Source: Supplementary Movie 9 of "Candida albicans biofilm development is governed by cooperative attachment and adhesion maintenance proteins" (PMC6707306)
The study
The authors film the fungus Candida albicans on the coverslip surface of a flow chamber, at a shear force like that of saliva (0.8 dynes/cm2), and compare wild-type cells with mutants and drug-treated cells.

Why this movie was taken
It is the drug-treatment condition. Wild-type cells (CAI4 background) are in YPD medium with 20 nM rapamycin throughout, a sublethal dose previously reported to raise expression of some adhesins. Untreated wild type is in a separate movie. Single panel, dark-field transmitted light, no fluorescent marker: cells scatter light and look bright on black; the authors use summed brightness as a measure of biomass. Flow is from right to left. The slide is at 23 °C; the flask supplying cells is at 37 °C. For the first 2 h the medium carries cells (1×10^6 per ml), imaged every 2 min; from 2 h it is cell-free, imaged every 15 min, so the time step jumps at 2 h. Clock in hours, top left. Scale bar 50 µm.

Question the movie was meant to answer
How do cells arrive on, stay on, leave and grow on the surface under flow in the presence of rapamycin, and what shapes do they take?

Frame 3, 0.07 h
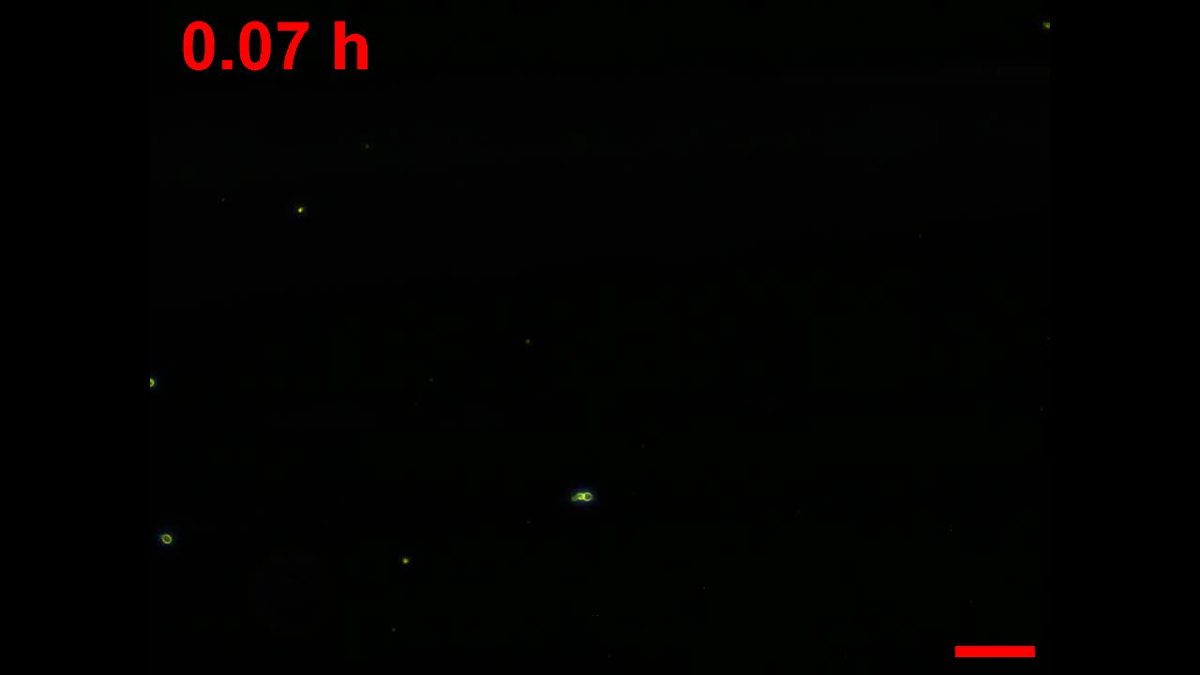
Candida albicans meets this surface as single yeast cells carried by flowing medium. To colonise it, a cell must touch the glass and hold on against saliva-like shear through wall adhesins, such as the Als family and, on hyphae, Hwp1. It can then detach, or stay and divide by budding, or elongate into pseudohyphae or hyphae; a daughter either separates and washes downstream or stays and adds to the biofilm. Rapamycin, bound to the fungal FKBP12, inhibits the TOR kinase complex TORC1, which couples nutrients to growth. In earlier work, 20 nM raised ALS1 and ALS3 transcripts in YPD at 30 °C, but made cells aggregate only in Spider medium at 37 °C, not in YPD [PMC2631134]. The movie therefore tests whether this makes cells stick better to the glass, to each other, or both, and at what cost to growth. Cells also pass from a 37 °C flask, which favours filamentation, to a 23 °C slide, which favours yeast.

Four minutes into seeding, the surface is almost bare. Only about three objects scatter light like whole cells: a rounded yeast, another near the downstream edge, and a doublet that is probably a mother with its bud. No filaments or clusters are evident. The smaller specks are probably debris, and one frame cannot show whether any cell is firmly attached.

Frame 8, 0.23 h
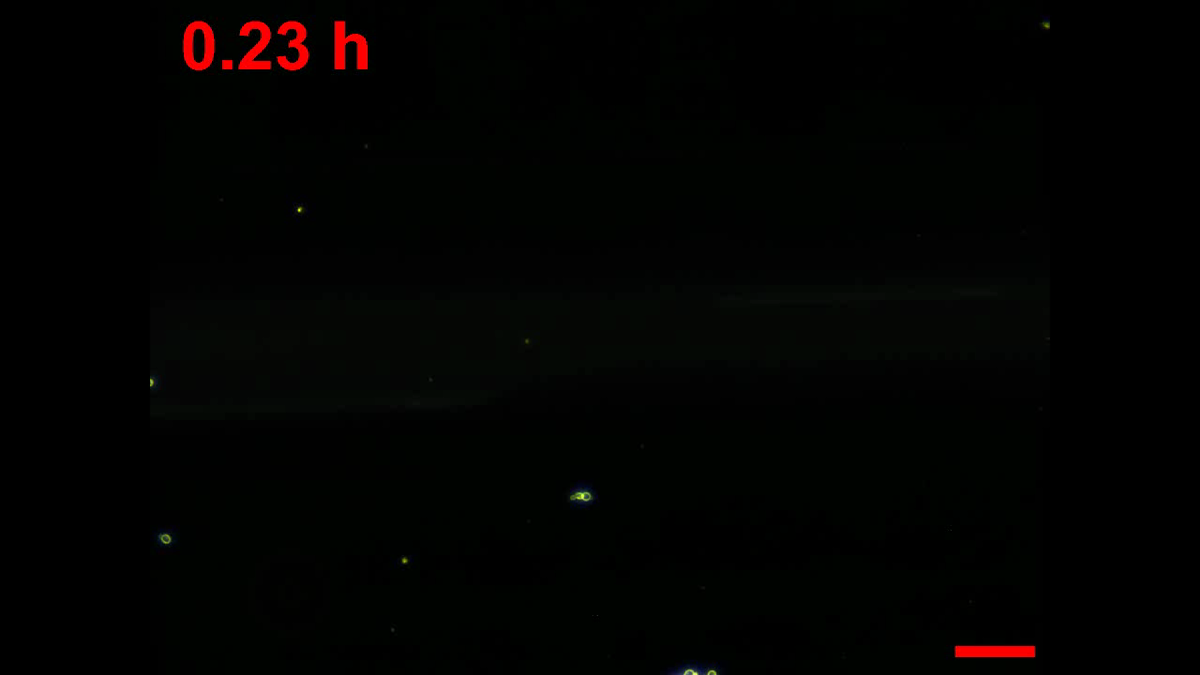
The first yeasts to touch the glass are holding against the flow, and others are beginning to join them. The doublet, the rounded yeast and the cell at the downstream edge keep their places through every image over these ten minutes, so the earlier doubt about attachment eases: shear is not dislodging them. Their bonds probably use adhesins already in the wall, with nonspecific contact contributing. At least two rounded cells arrived at the lower edge of the field by 0.13 h and have stayed, apparently landing within one two-minute step. They may have come in as a pair or small group, but the field edge cuts them off.

Streaks along the flow axis are probably suspended cells passing during the exposure, the broad ones well above the focal plane. Supply thus appears to exceed capture, as few passing cells reach the wall. No growth or filamentation is evident, which is expected so soon, and no rapamycin effect can be isolated yet.

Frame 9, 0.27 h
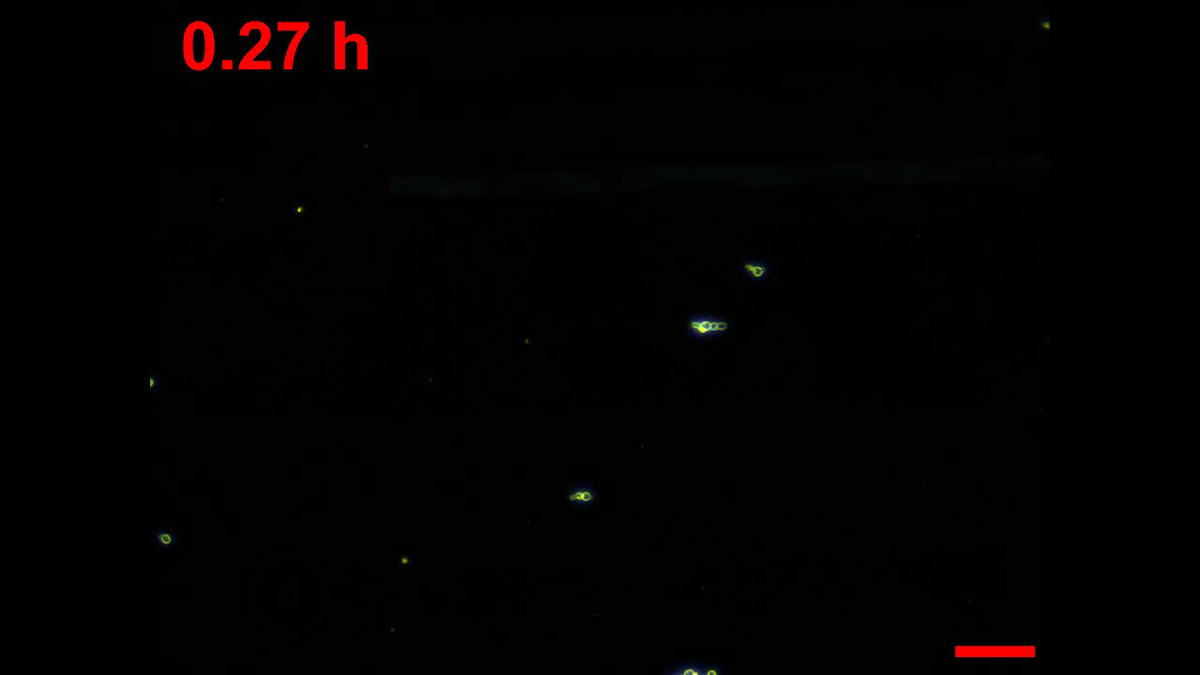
Candida cells are now reaching the glass as ready-made groups. Within one two-minute step, a chain of about four or five joined cells and a smaller group, a round cell with a narrower partner, settled in a region that was bare at 0.23 h. Budding takes over an hour, so neither group grew here. The first note's picture of single-cell arrival was therefore too narrow.

The cells may be mothers and daughters that never separated after division in the flask, or cells stuck together by wall adhesins. The row of rounded to oval cells favours the first for the chain, while the bright cell at its side could be a bud or an adherent cell. Rapamycin-promoted aggregation would fit but is not shown. The chain lies along the flow, as expected if shear swung it round. Both groups are sharply outlined, so they were still during the exposure, but firm attachment needs later frames. The earlier settlers have held their places.

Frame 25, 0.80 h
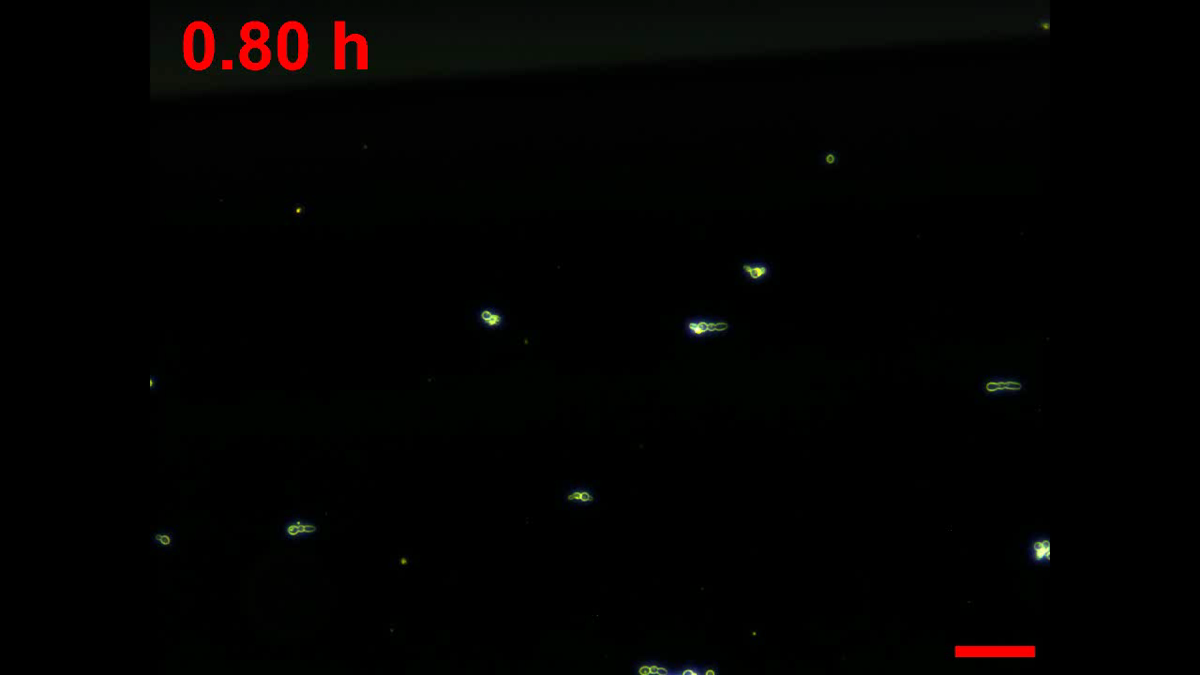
Candida cells are now building on the surface in two ways: cells land on bare glass, and some probably join cells already attached. Five or so landings, scattered across the field and mostly of joined cells, include an elongated three-cell chain that first appears by 0.53 h and lies along the flow. Its constricted, oval cells suggest incomplete separation, perhaps pseudohyphal growth begun in the warm flask; it has not visibly lengthened since.

Between 0.70 and 0.80 h the small group near the first chain and the pair at the upstream edge become abruptly bulkier and brighter. That is too fast for growth, so they probably captured passing cells through wall adhesins, although the field edge cuts off the second. Rapamycin could favour this, but untreated cells may do it too.

The earlier settlers remain, confirming that both groups seen at 0.27 h are firmly attached. The rounded yeast near the downstream edge now has a small protrusion, probably a bud, hinting that growth continues despite rapamycin.

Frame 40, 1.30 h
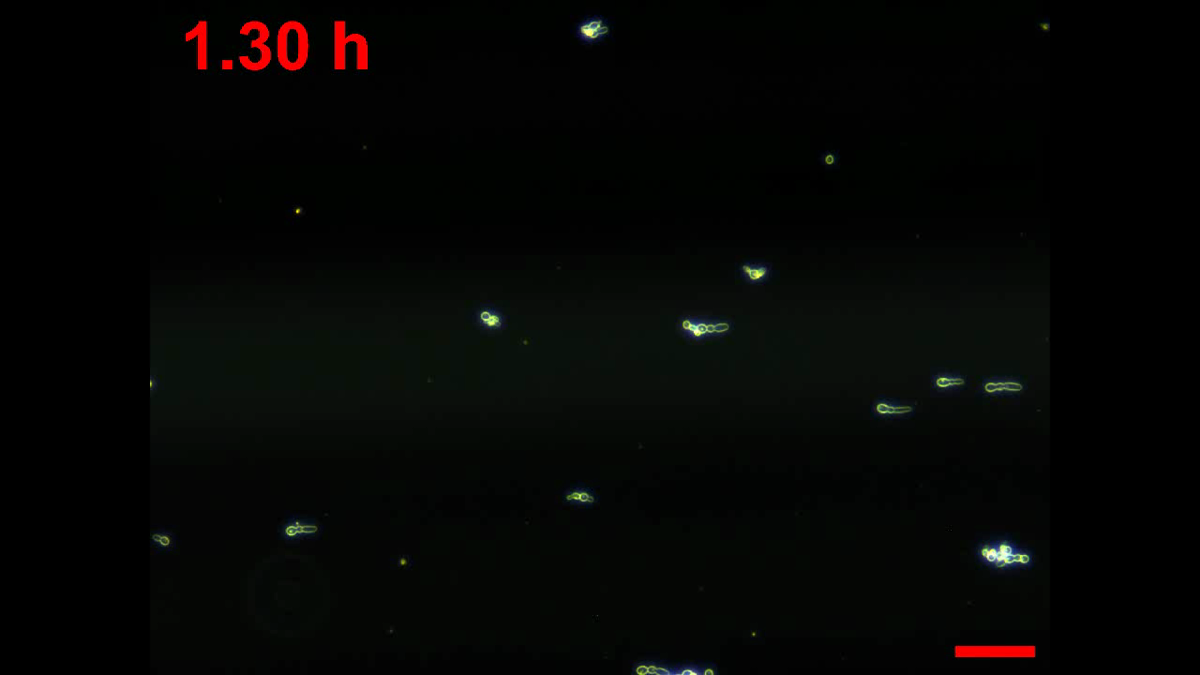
Candida aggregates are being pushed and reshaped by the flow while most attached cells hold on. Between 0.97 and 1.07 h the group at the upstream edge shifts 15–20 µm downstream, showing perhaps ten cells, and by 1.17 h it has opened into a shape drawn out along the flow. Its cells stay together, so cell–cell bonds probably outlast some contacts with the glass. The "capture" I inferred there earlier may partly have been this group moving into view. In the same two-minute step, a round cell appears at the first chain's downstream end, whose scattered light doubles while its bunched cells remain. The chain probably caught a cell, though one swinging out of the bunch is possible.

By 0.87 h a compact group and two round cells with narrow, constricted extensions have landed; they arrived preformed. Both extensions point upstream, perhaps because filament adhesins anchor them while the round cells trail. They do lengthen: one goes from about 19 to 22 µm by 1.30 h, roughly 5 µm/h, while the other gains under 1 µm. An earlier chain in the lower field and the downstream-edge yeast's bud also grow, so rapamycin has not stopped polarised growth. Aggregation under rapamycin is suggestive but unproven without untreated cells.

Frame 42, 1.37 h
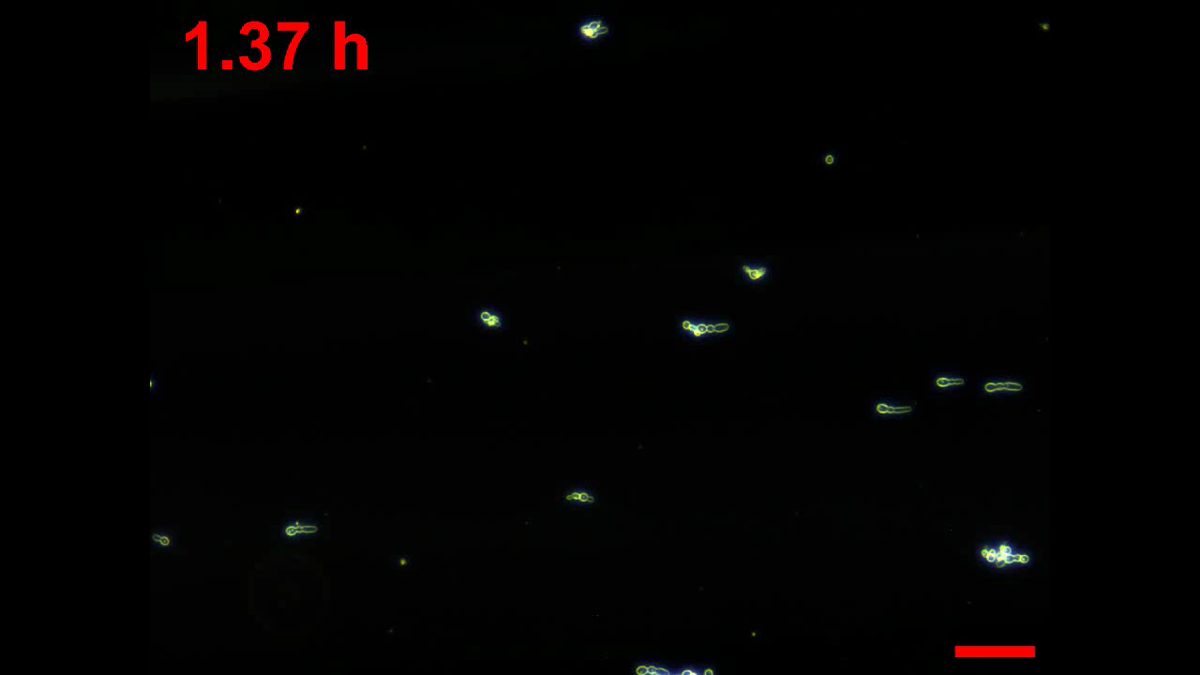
The attached Candida cells are holding still under shear: over these four minutes none visibly lands, leaves or changes shape. The large group near the upstream edge, which slid and opened out earlier, now keeps both its place and its outline. Its cells have probably formed enough new contacts with the glass to resist the drag, and its drawn-out shape lying along the flow may also reduce that drag. The round cell newly seated at the first chain's downstream end is equally steady, so these changes look like brief steps between stable states rather than continuous creep.

A broad, faint band along the flow, probably suspended cells passing out of focus, crosses the first two images without adding a settler, in keeping with capture being rare. The absence of visible budding or elongation says little about rapamycin, because four minutes is a small fraction of a cell cycle, particularly at 23 °C.

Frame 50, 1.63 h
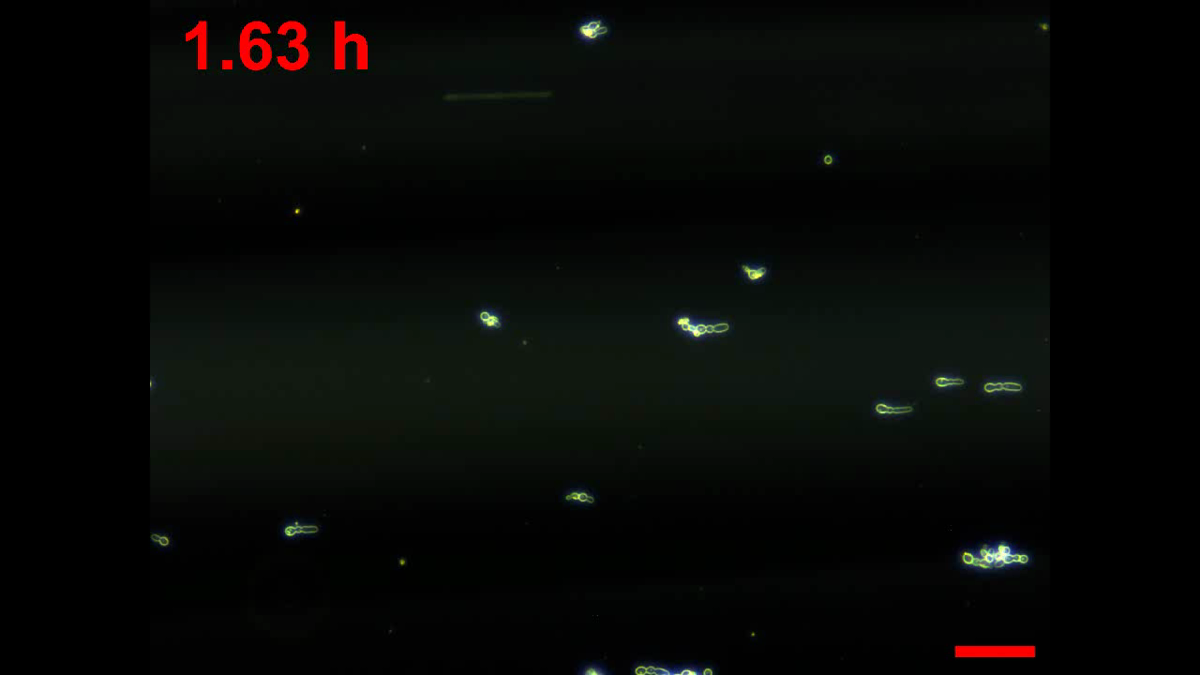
Candida groups are now gaining cells at their downstream ends, probably because resident cells catch passing ones through wall adhesins. The first chain's downstream tip becomes bulkier and brighter by 1.47 h. The large group near the upstream edge keeps its outline until 1.53 h, but by 1.57 h a rounded cell and oval neighbours extend it about 11 µm downstream. Its upstream end stays put, so it did not slide as before, and minutes are too short for budding to build this. Cells may lodge in the slower flow behind a cluster, or roll over it and catch there; cells already in the pile swinging outward could explain part of it.

Bare glass gains little: one bright object, cut off by the lower field edge, arrives by 1.40 h and stays. A narrow streak at 1.63 h is probably a cell passing close to the glass without sticking. No resident visibly leaves, and two filament-like cells keep extending by about 1 µm, so slow growth accompanies capture under rapamycin. Attached cells thus look like favoured landing sites, but rapamycin's contribution remains untested here.

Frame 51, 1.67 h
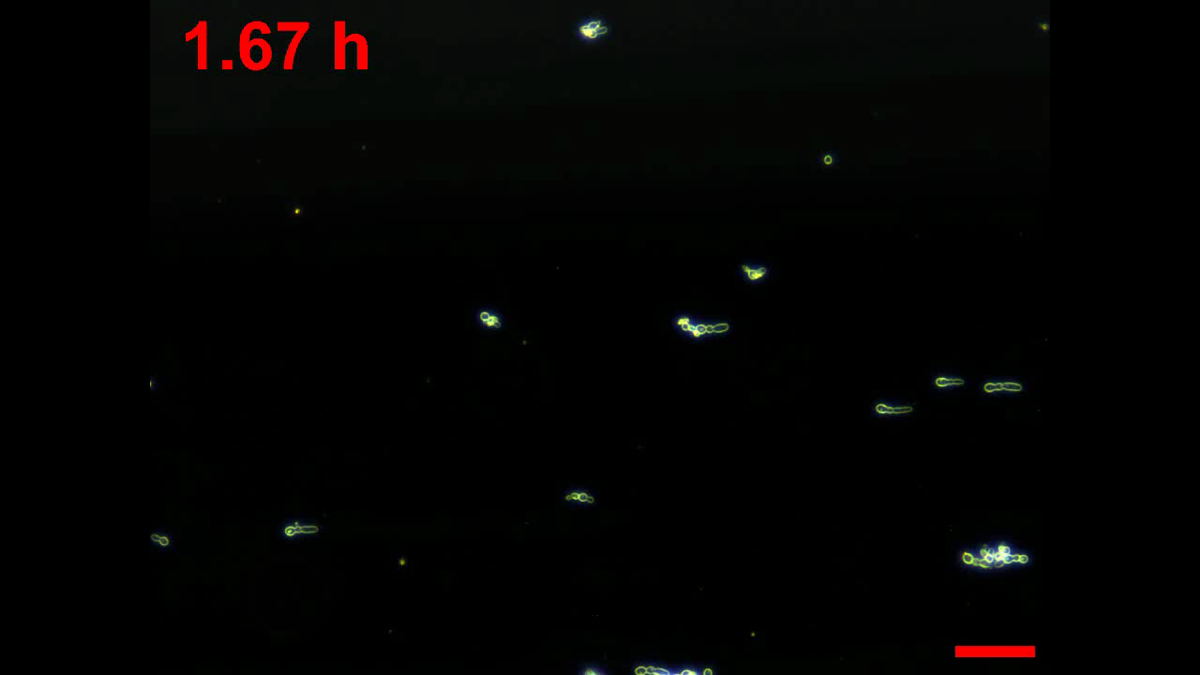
The attached Candida cells hold their places and shapes over these two minutes, with no visible landing, loss or growth. The cells that extended the large upstream group by 1.60 h are still at its downstream end, and the first chain keeps its bulkier tip. The new contacts, whether made by captured cells or by cells swinging out of the pile, are therefore already bearing the drag, probably through wall adhesins.

The narrow streak is gone and left no new settler along its path, which supports a suspended cell that passed without sticking. The broad haze along the flow has also faded, so fewer cells were probably passing out of focus during this exposure. That need not mean a lasting fall in supply, since seeding continues until 2 h. Two minutes is too short for budding or elongation to show, so this interval says nothing about rapamycin's effect on growth.

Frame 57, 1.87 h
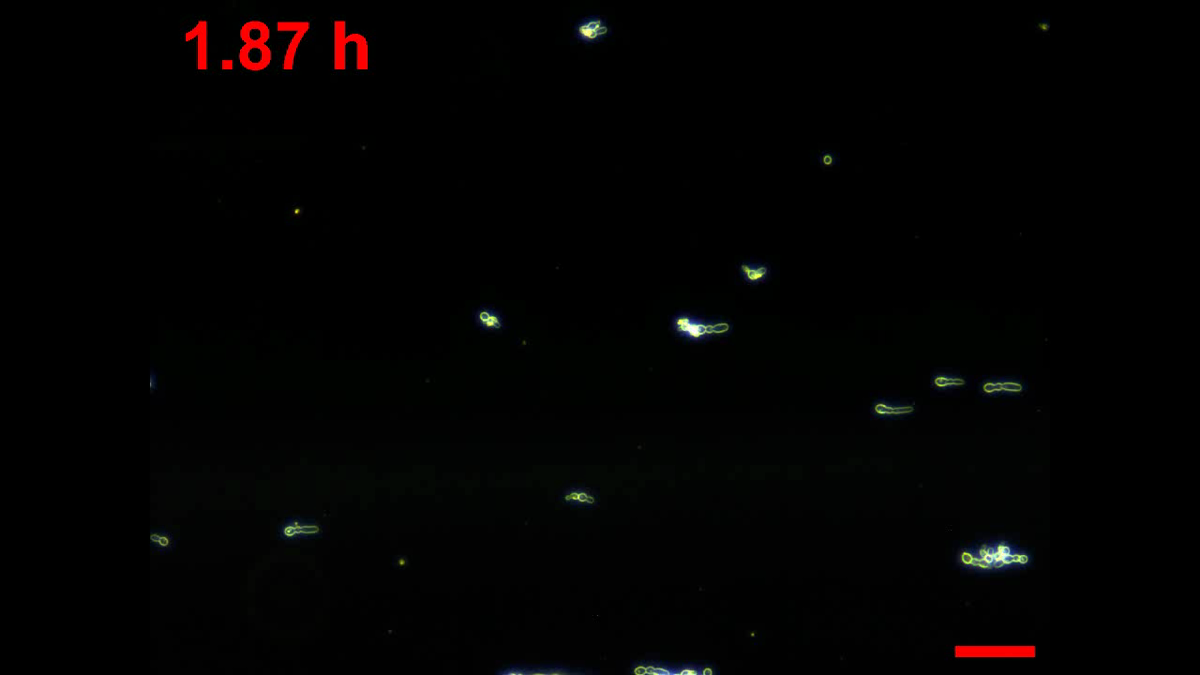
Attached Candida groups are again being rearranged by shear and probably by capture, while cells on open glass stay put. The group cut off by the lower field edge, which had stayed since 1.40 h, dims by 1.77 h. By 1.80 h it is gone, and a longer one lies roughly 35 µm downstream, stretched along the flow. The simplest reading is that the group slipped, re-caught and opened out, as the large upstream group did, with cell–cell bonds outlasting some glass contacts. Loss of one group and arrival of another would look the same at the field edge.

In that same two-minute step, the first chain's downstream half scatters about 40% more light while its upstream end stays fixed. This is too quick for budding, so it probably caught passing cells through wall adhesins, although folding of resident cells could contribute. Two separated groups changing together hints at a brief flow disturbance or a passing clump. Filament-like cells gain at most about half a micrometre here, and nothing isolates rapamycin's contribution.

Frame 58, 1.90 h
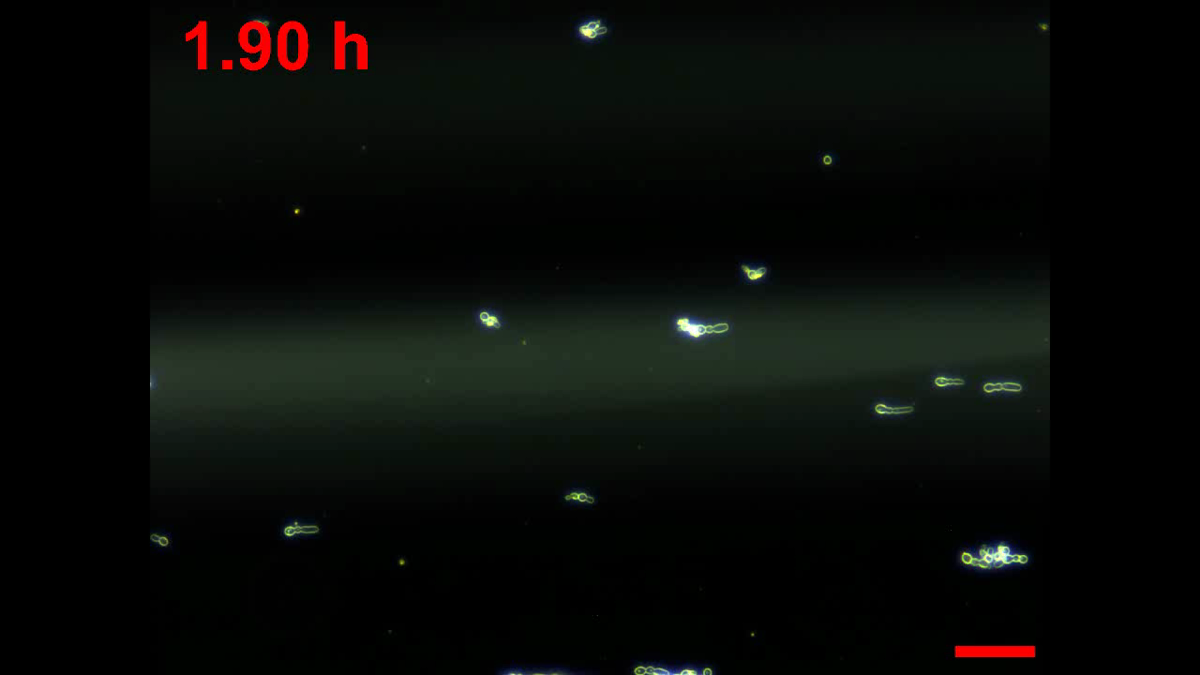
The attached Candida cells hold their places and outlines against shear over these two minutes, while suspended cells are still being delivered overhead. The brightest broad bands of this stretch lie along the flow, and probably come from large clumps, or several cells, passing well above the glass during the exposure. If they are clumps, cells are aggregating before they reach the surface, which fits the preformed groups that landed earlier. Blur hides their size, though, and untreated cells may clump too.

One small object, probably a cell or pair, newly appears near the downstream end of the upper edge, partly hidden by the clock. It is sharp enough to be at the glass, but one image cannot show whether it has stuck. The stretched group at the lower edge stays put, so its new contacts are bearing the drag, and the first chain keeps its dense downstream half. Growth would not show in so short a time.

